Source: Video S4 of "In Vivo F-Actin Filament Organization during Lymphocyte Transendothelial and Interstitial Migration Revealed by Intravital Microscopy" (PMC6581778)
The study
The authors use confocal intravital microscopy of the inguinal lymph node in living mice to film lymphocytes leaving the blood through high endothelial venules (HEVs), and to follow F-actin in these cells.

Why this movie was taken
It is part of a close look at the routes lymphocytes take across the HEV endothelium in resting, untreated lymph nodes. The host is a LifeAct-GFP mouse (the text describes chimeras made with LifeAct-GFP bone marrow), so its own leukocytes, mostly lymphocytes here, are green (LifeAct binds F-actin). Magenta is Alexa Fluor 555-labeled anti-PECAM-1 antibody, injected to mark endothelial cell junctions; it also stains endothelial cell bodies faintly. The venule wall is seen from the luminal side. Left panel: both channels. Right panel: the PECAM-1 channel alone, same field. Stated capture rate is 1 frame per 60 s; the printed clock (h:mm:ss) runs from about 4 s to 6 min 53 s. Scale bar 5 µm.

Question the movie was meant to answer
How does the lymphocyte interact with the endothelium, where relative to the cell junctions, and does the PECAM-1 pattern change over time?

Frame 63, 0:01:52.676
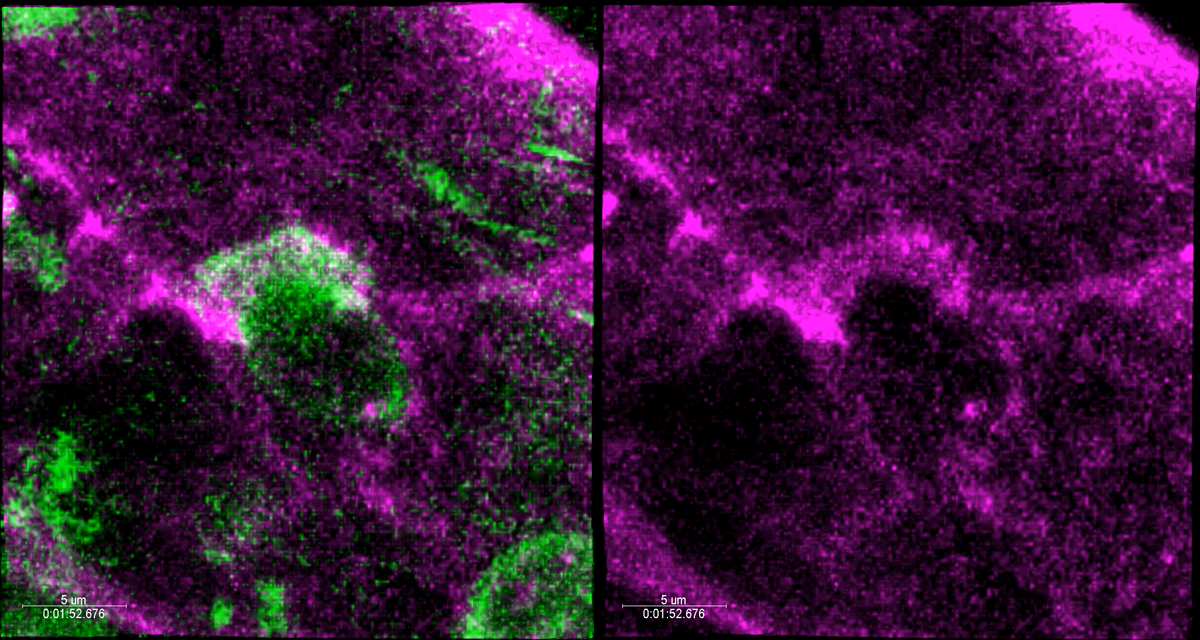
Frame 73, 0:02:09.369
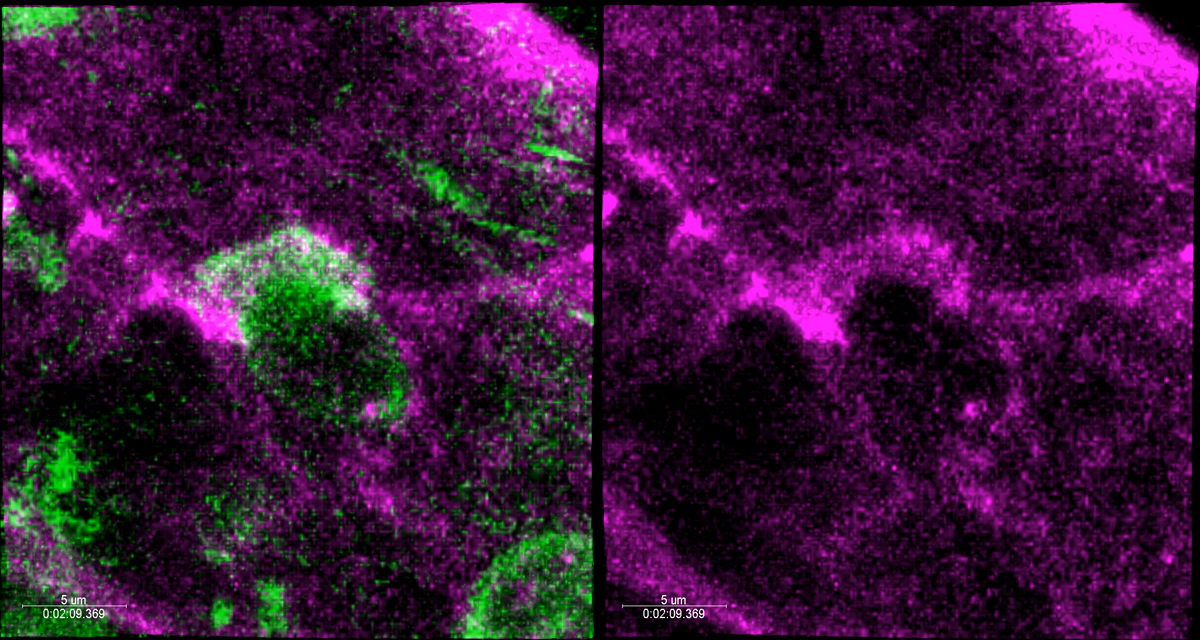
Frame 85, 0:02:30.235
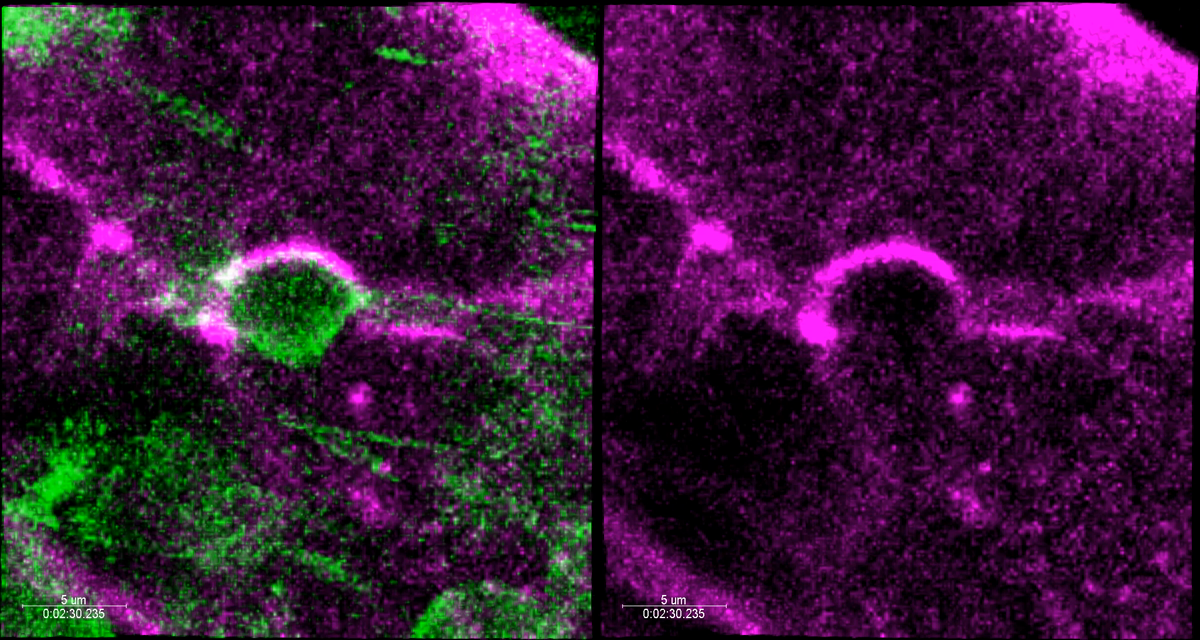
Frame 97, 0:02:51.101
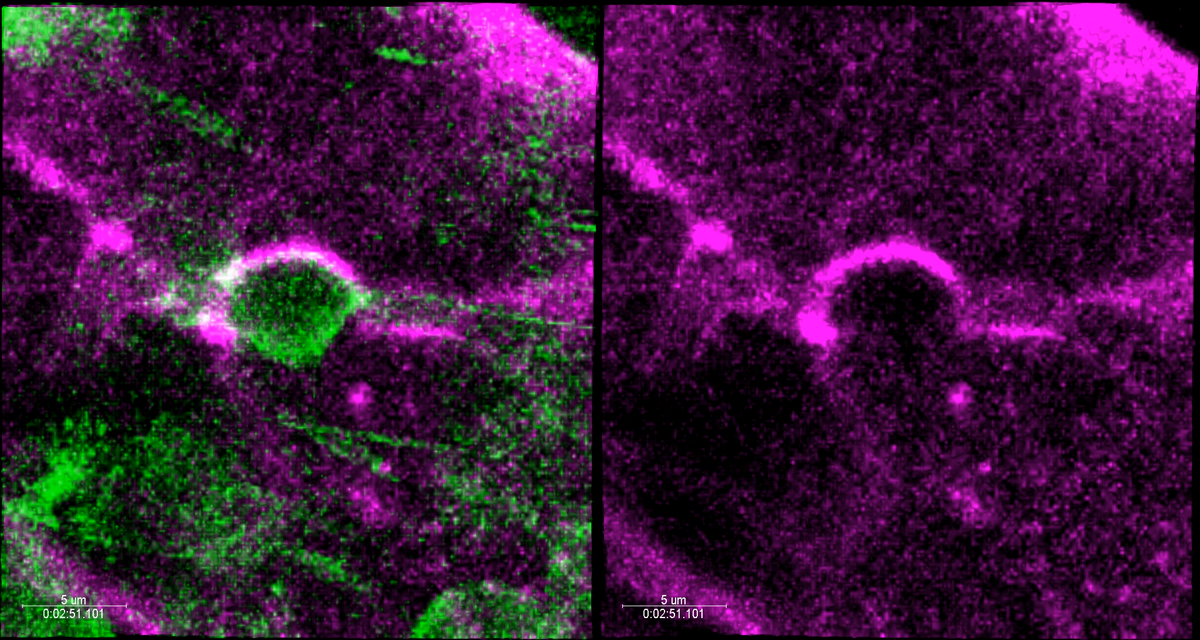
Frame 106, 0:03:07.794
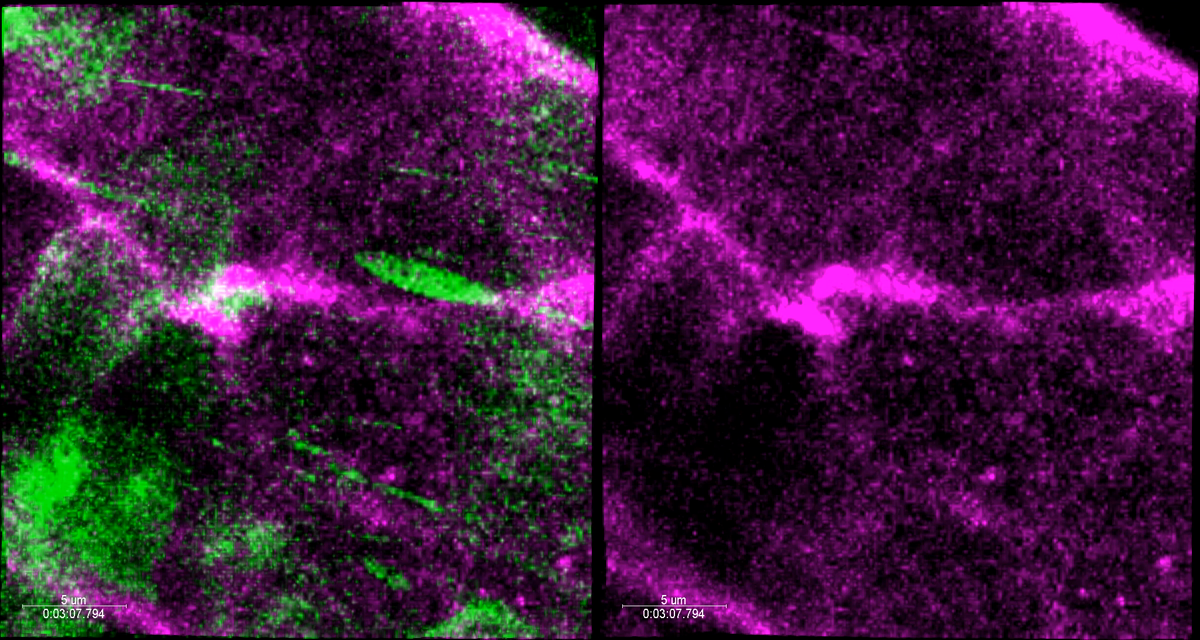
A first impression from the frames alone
The junction opens like a one-sided lip: both arches bow into the same endothelial cell. Seen: at 1:52, 2:30, 5:38, 6:15 and 6:53 the arch always bows toward the same neighbouring endothelial cell, and the opposite side of the recess never gains a PECAM-1 rim. Before engagement the same stretch was already broad and patchy, while flanking stretches were narrow. Inference: one endothelial cell may overlap the other there, so that its free edge is lifted as a flap while the other cell forms the floor. That would make the gate directional and would predict the entry site from the resting junction. It would also explain why a route between cells gives a half-ring instead of a closed ring. Viewing angle on a sloping wall could also hide the second rim.

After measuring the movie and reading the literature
Vessel-wall junction twice arches the same way
At one spot on one vessel wall, the border between two endothelial cells arched to the same side twice within seven minutes, once around a crossing lymphocyte and once with no visible cell; the authors explain the first as an intact border pushed aside by a hole through one cell, and a lifted flap was not tested.

The tests that would establish a lifted lip cannot be run on these files: they need separate labels on the two endothelial cells, reslicing of raw stacks, and many events. What follows is one site on one border in one movie.

The observation is largely real. The movie has 12 images. A lymphocyte settles below the border, and the diffuse PECAM-1 band sharpens into an arch above it. After closure, an arch forms again at the same place. Both arches (2 of 2) bow into the same neighbour. Radial profiles at frames 95 and 222 find a strong rim above and cell-body-level signal below, apart from the bright feet. The paracellular pore in Video S3 is bright on both opposite faces, though its own sides are faint. The authors' rotating view of arch 1 shows no second rim; arch 2 has no such view.

Four measurements speak against a one-way, predictable gate. The adjacent stretch bows the opposite way in 2 of 5 arch images (frames 95 and 222). The second recess has no visible green cell: GFP 10-24 versus 69-77 in the first, so two deformations are seen but only one crossing. The resting band is equally broad at the ends of the field, so width does not single out the site. Integrated PECAM-1 rises in some arch images and falls in others, so it supports neither tilting nor recruitment.

The source paper already explains the first arch: a hole through one cell's body near the border, pushing the intact junction aside (Figure 3 and the legends of Videos S4 and S6). That predicts a half-ring with no flap. It is itself an inference from an unbroken-looking line. One feature fits poorly: at frame 95 green signal lies between two separating PECAM-1 strands on the right, so an oblique or overlapping junction remains possible at about 25%.

The lip idea is known in kind: PMC8437435 describes one-sided PECAM-1-positive junctional protrusions, neutrophils passing underneath, and reuse of exits. PMC9715433 reports HEV hot spots for lymphocytes.

What remains unmentioned in what I read is a second arch at the same place and direction without a visible cell, after the published series ends. It is one instance with an unknown cause. Reslicing the original stacks at 5:38-6:53 would show whether an unlabelled cell is there and whether a second rim is hidden.

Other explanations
1. Overlapping or oblique junction with a lifted lip, about 25%, untested. For: broad resting band, same place and direction in 2 of 2 arches, GFP between strands in frame 95. Against: opposite bow next door in 2 of 5 arch images; equal breadth where nothing opened; no GFP between the strands in 222 (12.6 versus 15.5 above); no visible cell in arch 2.
2. Viewing angle or limited depth hiding a second rim, about 10%. For: sloping wall, Z-projections, and the control's own sides are faint. Against: no second rim in the 3D view of arch 1. Arch 2 has no 3D view, so there it stays open.
3. One-sided PECAM-1 recruitment, about 5%. For: integral up in 68, 112 and 237. Against: down or unchanged in 95, 200, 222.
4. Drift or splice artefact, under 2%: the arch changes shape locally after registration.

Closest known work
Nearest for the observation: PMC6581778 (source, opened): same arch 1, explained as transcellular. What is left: a second arch, same place and direction, without a visible cell, n = 1.
Nearest for the mechanism: PMC8437435 (opened, passages): one-sided PECAM-1-positive junctional protrusions; neutrophils cross underneath; later cells reuse the exit; mosaic labels used. Differs: neutrophils on cultured endothelium, with unquantified protrusions in inflamed muscle. A lip in a resting HEV would be new, but is not shown here.
PMC9715433 (opened, passages): T and B cell hot spots across HEV endothelium, mechanism unknown; routes hard to distinguish in HEVs.
PMC11196655 (opened, passages): para- versus transcellular neutrophil routes in vivo; bow direction not addressed in passages seen.
PMC2250804 (opened, introductory passages only): endothelial domes over neutrophils; nothing seen on bow direction.

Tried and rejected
The first control profile was mis-centred, discarded and redone. Registration is weak in images 135-180, so small shifts there are not interpreted. My earlier statement that the right stretch bows oppositely whenever an arch is up was too wide: 2 of 5 arch images. 'No rise in integral' held only for frame 95 and is withdrawn as a general claim. Width as a predictor of site failed. Video S1 pore direction was not counted (arrows, low resolution). The late full ring in Video S3 (frame 225) lies off the border and was not used as a junction control.

